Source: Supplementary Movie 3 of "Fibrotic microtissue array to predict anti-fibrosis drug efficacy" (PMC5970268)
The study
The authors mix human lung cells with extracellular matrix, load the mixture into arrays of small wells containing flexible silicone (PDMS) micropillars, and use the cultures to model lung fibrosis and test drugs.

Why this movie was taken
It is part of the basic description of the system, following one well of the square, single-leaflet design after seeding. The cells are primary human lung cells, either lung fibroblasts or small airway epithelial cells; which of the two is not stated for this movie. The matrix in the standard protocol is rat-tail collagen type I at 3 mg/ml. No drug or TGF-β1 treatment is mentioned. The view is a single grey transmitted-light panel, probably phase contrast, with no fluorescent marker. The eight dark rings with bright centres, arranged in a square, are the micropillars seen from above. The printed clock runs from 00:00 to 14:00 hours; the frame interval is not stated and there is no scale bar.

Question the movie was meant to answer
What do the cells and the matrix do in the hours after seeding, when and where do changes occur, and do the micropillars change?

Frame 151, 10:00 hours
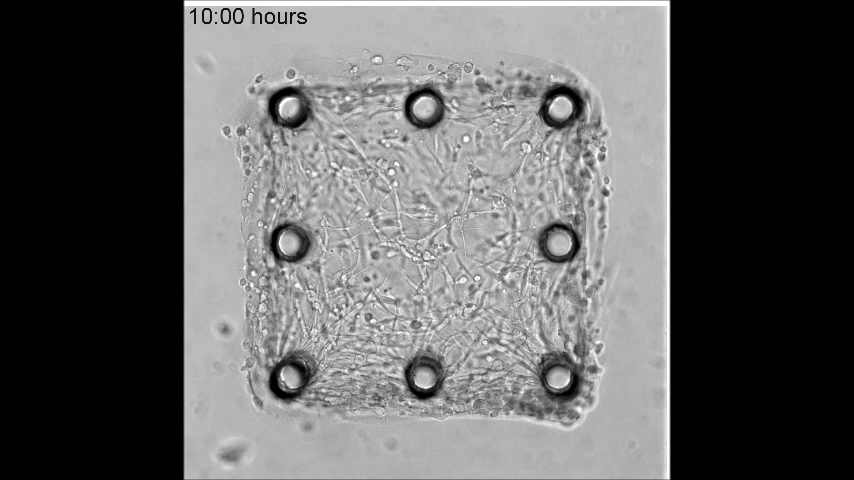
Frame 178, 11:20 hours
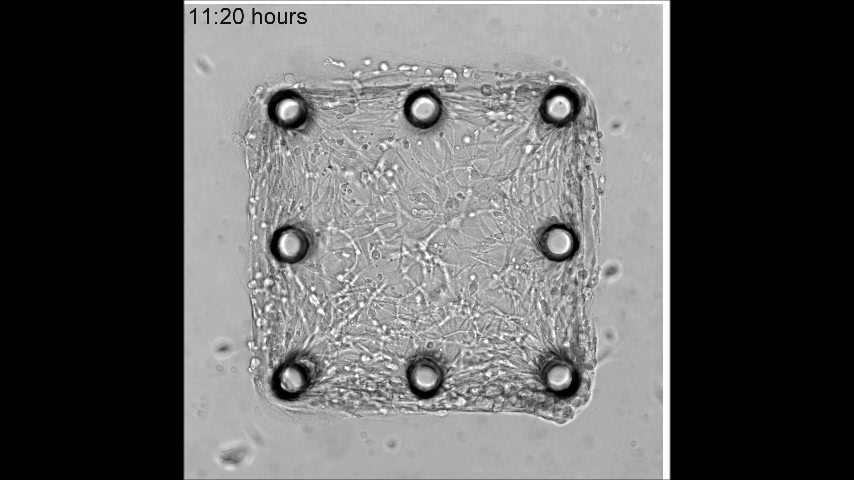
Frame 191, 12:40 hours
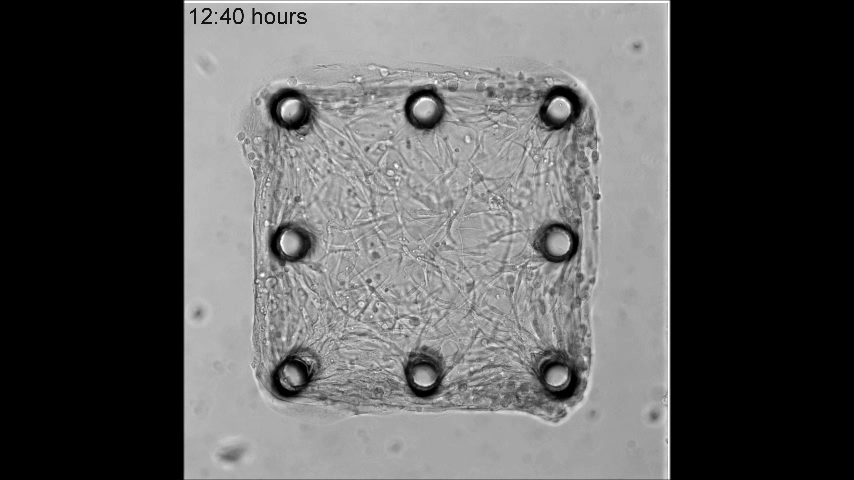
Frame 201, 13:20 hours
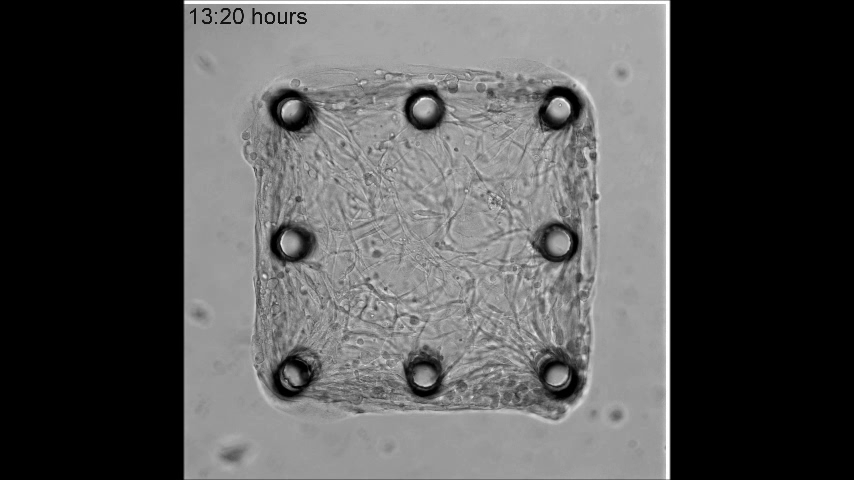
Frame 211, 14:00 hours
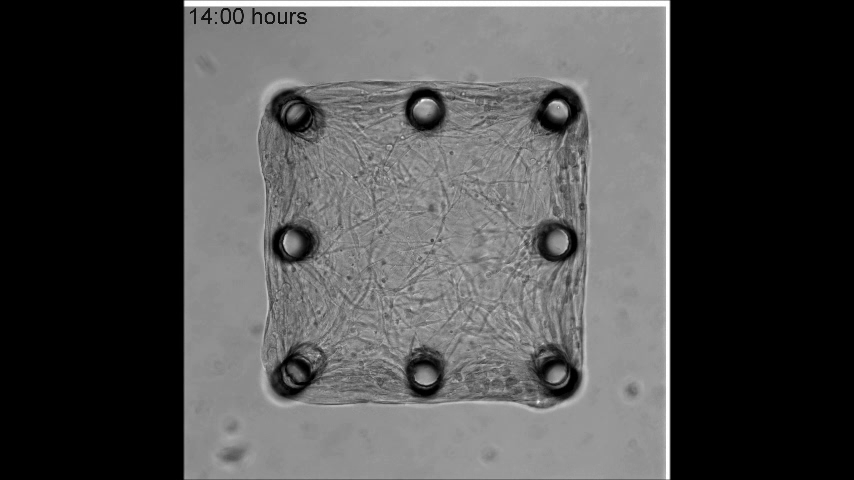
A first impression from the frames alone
The tissue tightens and the corner pillars yield in one late jump after hours of near-stall. Seen: from 12:00 to 13:20 the outline hardly changes. In the single step to 14:00 every border draws in, the side bulge and outer round cells are lost from view, the transparent skirt nearly disappears, and corner pillars become clearly doubled. The corner beside the bulge leans most abruptly just as the bulge is absorbed. Inference: the skirt may have held slack that shielded this anchor, so absorbing it passed load to the pillar, a threshold-like transfer rather than steady creep. Alternatives: a longer real gap before the last image, a changed focal plane, or a sudden rise in contractility. Each clock label appears to be held for about ten frames (sampled pairs look identical), so real sampling is probably every 40 minutes and the jump is one interval.

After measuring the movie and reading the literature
Tissue tightens sharply in the last picture only
In one movie of a lung tissue stretched between flexible posts, the last picture shows a much tighter tissue and all four corner posts leaning further, but with one picture pair and no recording times we cannot say whether the tissue sped up or several hours went unrecorded.

What decides this claim cannot be tested here: there are no raw acquisition times, no denser images and no second well. The evidence is one image pair in one movie; the file holds 22 images, each held for ten frames.

Seen. Between 13:20 and 14:00 the tissue outline shrinks 10.4%, 9 of 9 border lines move in by 8-12 px, and 8 of 8 pillar discs move inward, 4 of 4 corners by 1.5-3.1 px. In 7 of 8 pillars this exceeds every earlier single step since 4:00; the bottom middle pillar is the exception. The skirt, bulge and outer round cells disappear from view. Debris on the floor stays put and fine detail is equally sharp, so drift or a gross focus change does not make the shrinkage.

The earlier hours are a slowing of the outline, not of the load. Area falls only 2.2% from 12:00 to 13:20 and is flat in the second half, yet 4 of 4 corner discs lean in by about 1 px, and the lower-left pillar is already doubled by 12:00.

Against the proposed cause: the upper-left pillar was leaning while the bulge was still there, and the lower-left pillar, away from that bulge, moved almost as much in the last step (2.9 against 3.1 px). The lower-left corner lost its own skirt too, so a general skirt effect is not excluded, but no image shows which came first.

Untested: why the step is large. It is worth 3.9-7.5 earlier intervals at corners and about seven by area, and the central cell pattern changes as much as it usually does over 4-6 intervals (0.29). This favours a last image taken later than labelled (0.45). The support is limited: the pattern also fell to 0.35 at 12:00, with a focus change and no jump in shape; fast deformation alone could scramble it; two mid-side pillars give only 1.6 and 2.9 intervals; and the legend states 14 hours without a gap. A true whole-tissue acceleration remains possible (0.35).

The source paper reports compaction, a shaped tissue within 14 h and pillar bending as daily force. The jump was not found in the parts read; Figs 3-6 and several supplementary figures were not viewed. The other movies are simulations. The nearest opened work has fibroblasts compacting collagen onto cantilevers over hours (PMC4799373). What is left is an uneven-looking final step in one well, with its cause open.

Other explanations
1) Real whole-tissue acceleration within 40 min (0.35). For: printed clock and legend; 4 of 4 corners and 9 of 9 border lines move. Against: cell pattern changes by several intervals' worth, though that clock is confounded by focus and deformation; one image pair. 2) Bulge or skirt slack shields one pillar and passes load on at a threshold (0.08). For: bulge and skirt vanish in the step in which TL leans most (3.1 px). Against: TL already leaned 1.2 to 3.6 px from 10:00 to 13:20 with the bulge present; BL, away from the bulge, moves 2.9 px. BL also loses its own skirt, so a general skirt effect is not excluded. No cut or dense sampling to test it. 3) Focus or small z change exaggerating the step (0.07). For: such a change occurred at 12:00. Against: borders move 8-12 px, matched spectra, still debris. The final image is the darkest of the 22 (74.5; next 76.3), so lighting differs, but uneven light cannot move borders. 4) Tissue sliding up to the pillar heads (0.05). Known in related devices (PMC4799373); no z data here.

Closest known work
Nearest opened: PMC4799373 (passages), fibroblast-collagen microtissues on cantilevers: contraction a few hours after polymerization, gels slide up and are caught by the caps, tissues formed overnight. Same: compaction loads flexible posts. Differs: its tension trace follows wounding, not formation. Left as new: only an uneven-looking final step in one well, cause unknown. PMC5970268 (source, passages and figures opened): same device, daily force. PMC13738475 (abstract only): steadily rising force, then oscillations at about 30 min, also in pillar-anchored microtissues; differs from one lasting step. PMC5001707 (passages opened): no matching step in what was read. PMC6422899 and PMC7500532 (not opened, search openings only): prestress and stress relaxation in microtissues.

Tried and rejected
First area segmentation included the well edge; replaced by a background-scaled outline. First pillar finders found nothing or were mis-centred; replaced by a disc template. An edge-profile tracker mostly returned zeros, not used. Small-window correlation hit its search limit; repeated with larger windows, two scales and a floor. Per-edge 'equivalent intervals' range from 3.5 to 30 because some earlier slopes are near zero; not used. My first verdict 'sampling artefact' was withdrawn: missing time is inferred, and the correlation clock also dropped at 12:00 without a shape jump.

